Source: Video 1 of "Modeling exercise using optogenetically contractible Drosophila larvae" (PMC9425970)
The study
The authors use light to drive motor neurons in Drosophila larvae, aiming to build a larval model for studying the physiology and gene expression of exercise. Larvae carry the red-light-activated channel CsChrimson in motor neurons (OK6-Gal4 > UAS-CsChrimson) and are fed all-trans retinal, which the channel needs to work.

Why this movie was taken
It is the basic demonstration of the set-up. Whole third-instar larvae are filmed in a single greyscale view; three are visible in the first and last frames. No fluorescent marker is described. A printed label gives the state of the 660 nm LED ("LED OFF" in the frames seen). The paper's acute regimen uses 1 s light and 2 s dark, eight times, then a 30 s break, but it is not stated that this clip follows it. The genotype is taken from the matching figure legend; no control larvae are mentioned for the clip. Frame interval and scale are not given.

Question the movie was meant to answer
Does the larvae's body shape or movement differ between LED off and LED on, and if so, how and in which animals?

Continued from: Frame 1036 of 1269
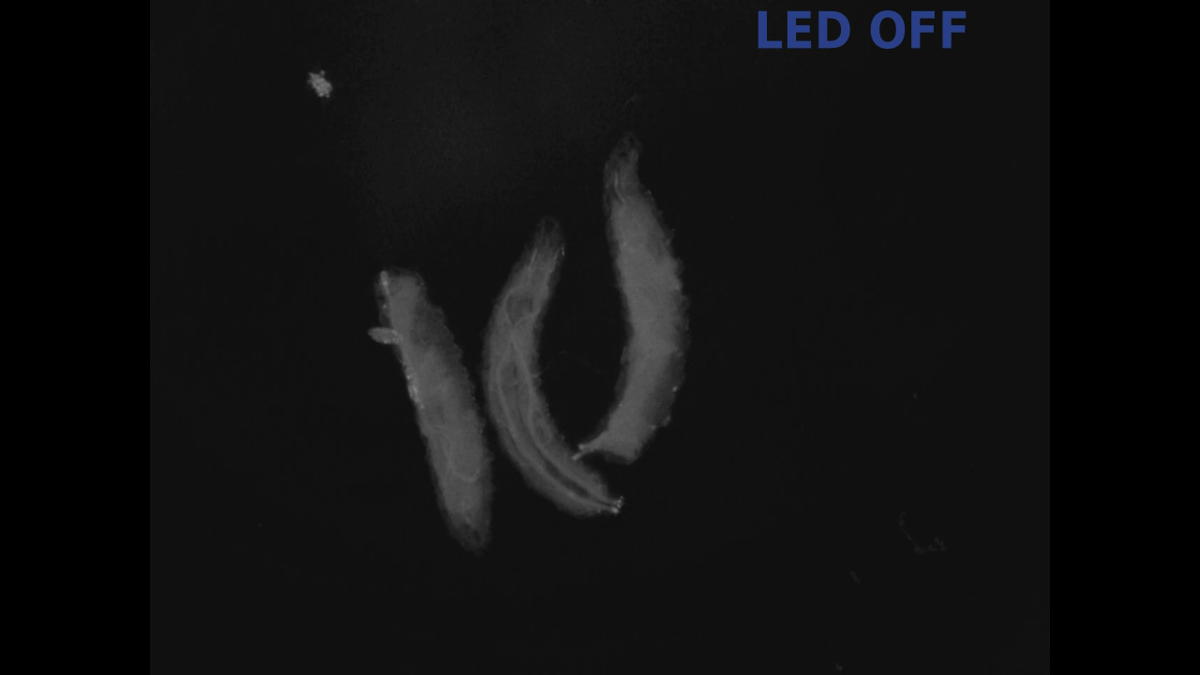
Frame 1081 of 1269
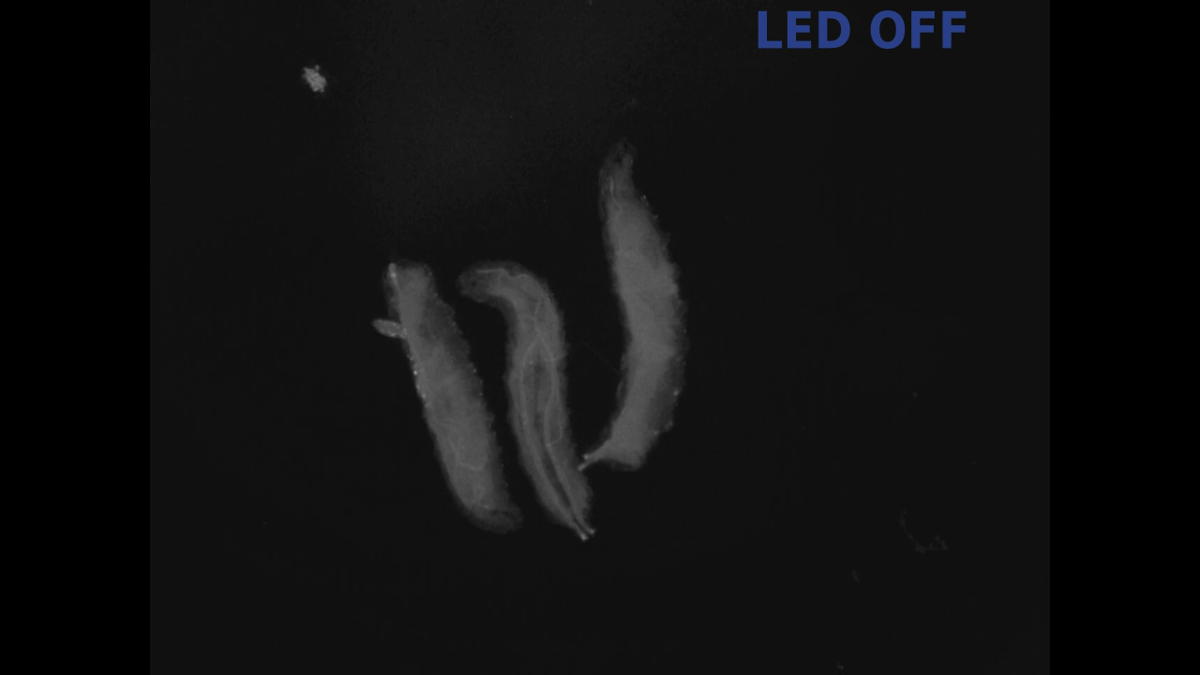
With the LED still off, the middle larva undoes the bend it had just built and reverses its front half, so its circuits can pass one-sided tone back across the body. It first relaxes its C: the front straightens by about 23 frames into the interval. Its head then hooks toward the left-hand larva, and over the last 15 frames the bend sharpens to nearly a right angle. The tail follows later, swinging the same way into line with the rear trunk. Length along the body changes little, so longitudinal muscles are probably relaxing on the old inner side as those opposite contract, first in anterior segments.

The left-hand larva separately curls its tapered, translucent end toward the middle larva while its blunt end stays put. That mobility modestly supports it being the head. The right-hand larva barely changes. These movements resemble head sweeping, with no shared shortening or crawling wave evident.

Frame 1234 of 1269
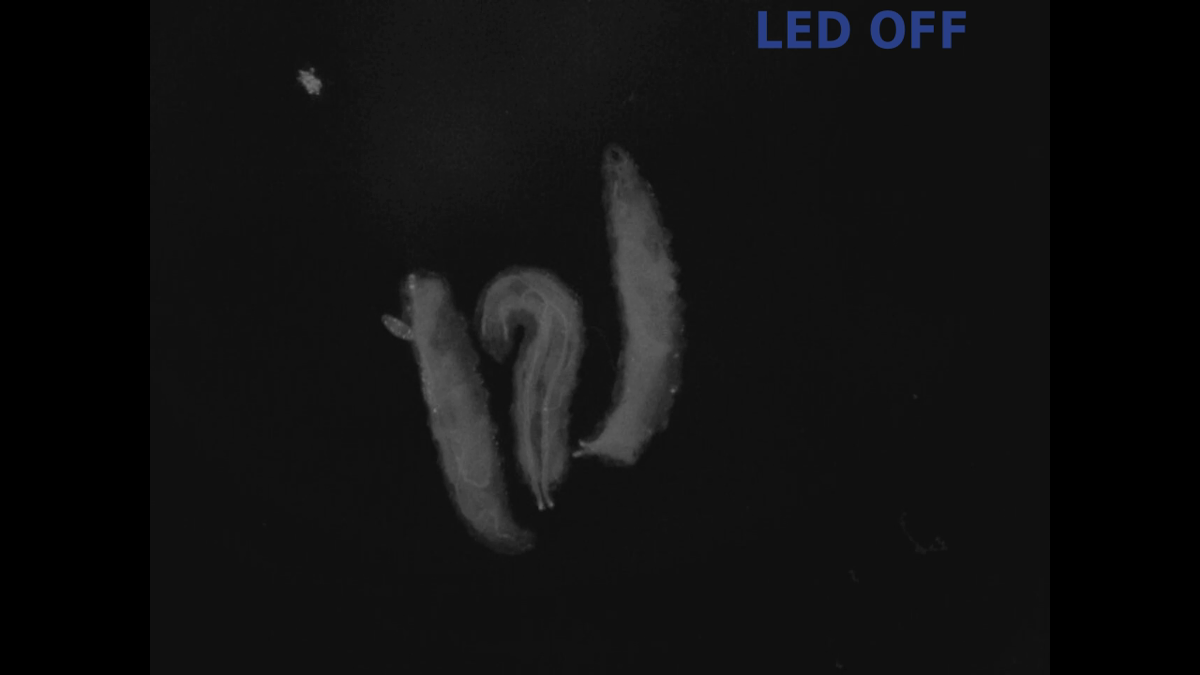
With the LED still off, the middle larva releases its head bend, rests in the opposite curve, then repeats the same turn more strongly, so its own circuits can alternate the side of muscle tone. By about 26 frames it has become nearly straight, with a slim, extended head, and about 8% longer, as expected if the contracted anterior muscles slacken and fluid pressure refills the front. Its tail then swings toward the right-hand larva, leaving a shallow C whose shape changes little for about 50 frames while the head pulls in slightly and pushes out again.

The return is faster. Within about 26 frames the head hooks back toward the left-hand larva, and by the end it points tailward while the rear trunk and tail come into line. As it coils the body looks about a tenth shorter than when straight, so outer-side longitudinal muscles may be partly active too, though a head tipped out of plane would also shorten its outline. One-sided contraction still fits better than shared motor drive.

The other two larvae mainly hold their shapes, with slight shifts. The turn is therefore one animal's own, with no shared shortening or crawling wave evident.

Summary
Each larva is a pressurised tube, so contraction of its body-wall muscles directly changes its length and shape. With the LED off (frames 1 to about 290), each animal's own circuits produced unsynchronised head sweeps and bends. The right-hand larva coiled almost into a ring and then uncoiled by frame 283. Just after the label turned ON, all three began to shorten together (frame 298); by 301-310 they were short, thick, scalloped and straighter. CsChrimson was presumably driving many motor neurons together, so longitudinal muscles on both sides shortened and overrode one-sided tone. After the light, fluid pressure and circumferential tone probably re-extended the bodies, though not to their former length, and self-generated bending returned by 367. Second and third pulses repeated the contraction (from about 382 and 466), each followed by release. The three contractions began about 84 frames apart, a regular rhythm roughly in keeping with 1 s on, 2 s off. From about 500 to 1234, in the dark, the larvae moved independently and slowly regained length, with repeated turns by the middle one; the last frames repeat a still image. No clear crawling wave appeared at any time.

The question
Yes: body shape and movement differ between LED off and on, in all three larvae. With the LED off, they are mostly long, often curved, and move independently. With it on, they shorten and thicken together, straighten where bent, and hold. In frame 403 each is about 35% shorter than in frame 283. Frames 298-310, 403 and 472 show the response; 367, 421 and 499-616 show reversal.

The movie answers the descriptive question clearly, but the mechanism only partly. Without a retinal-free or driver-only control, a startle response is not excluded. Fast, repeated, whole-body contraction favours direct motor drive, and in other work red light of 625 nm, at an intensity that activates CsChrimson, caused negligible behaviour in control larvae fed retinal (PMC4466337).

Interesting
1. The response tracks the light more tightly than the label suggests. A faint background glow, probably stray LED light, steps up at about frames 301, 382 and 466 and stays about 24 frames each time. Shortening starts within about three frames of it, and lengthening begins within about ten frames of its end. The label leads or trails it by up to nine frames, so differences in release measured from the label are not evidence of fatigue. Fairly sure. Test: record a synchronised light signal with muscle voltage and force.

2. Relaxation is incomplete, while the contracted length is nearly constant. By frame 367 the larvae regained only about 77 to 90% of their earlier length, so later pulses shortened them by a smaller fraction, yet to about the same minimum. The left-hand larva needed until near the end to approach its earlier length. Residual tone or slow refilling could explain this; a roll or tilt could add to it. Sure of the measurement, unsure of the cause. Test: track length for longer, with light-only and no-light controls.

3. Recovery is regional. After the third pulse, the middle larva's head extended before its tail, so anterior muscles may relax first or regain central control sooner. Fairly sure for this animal, but it is one event. Test: image muscle calcium by segment in many larvae, with and without central input.

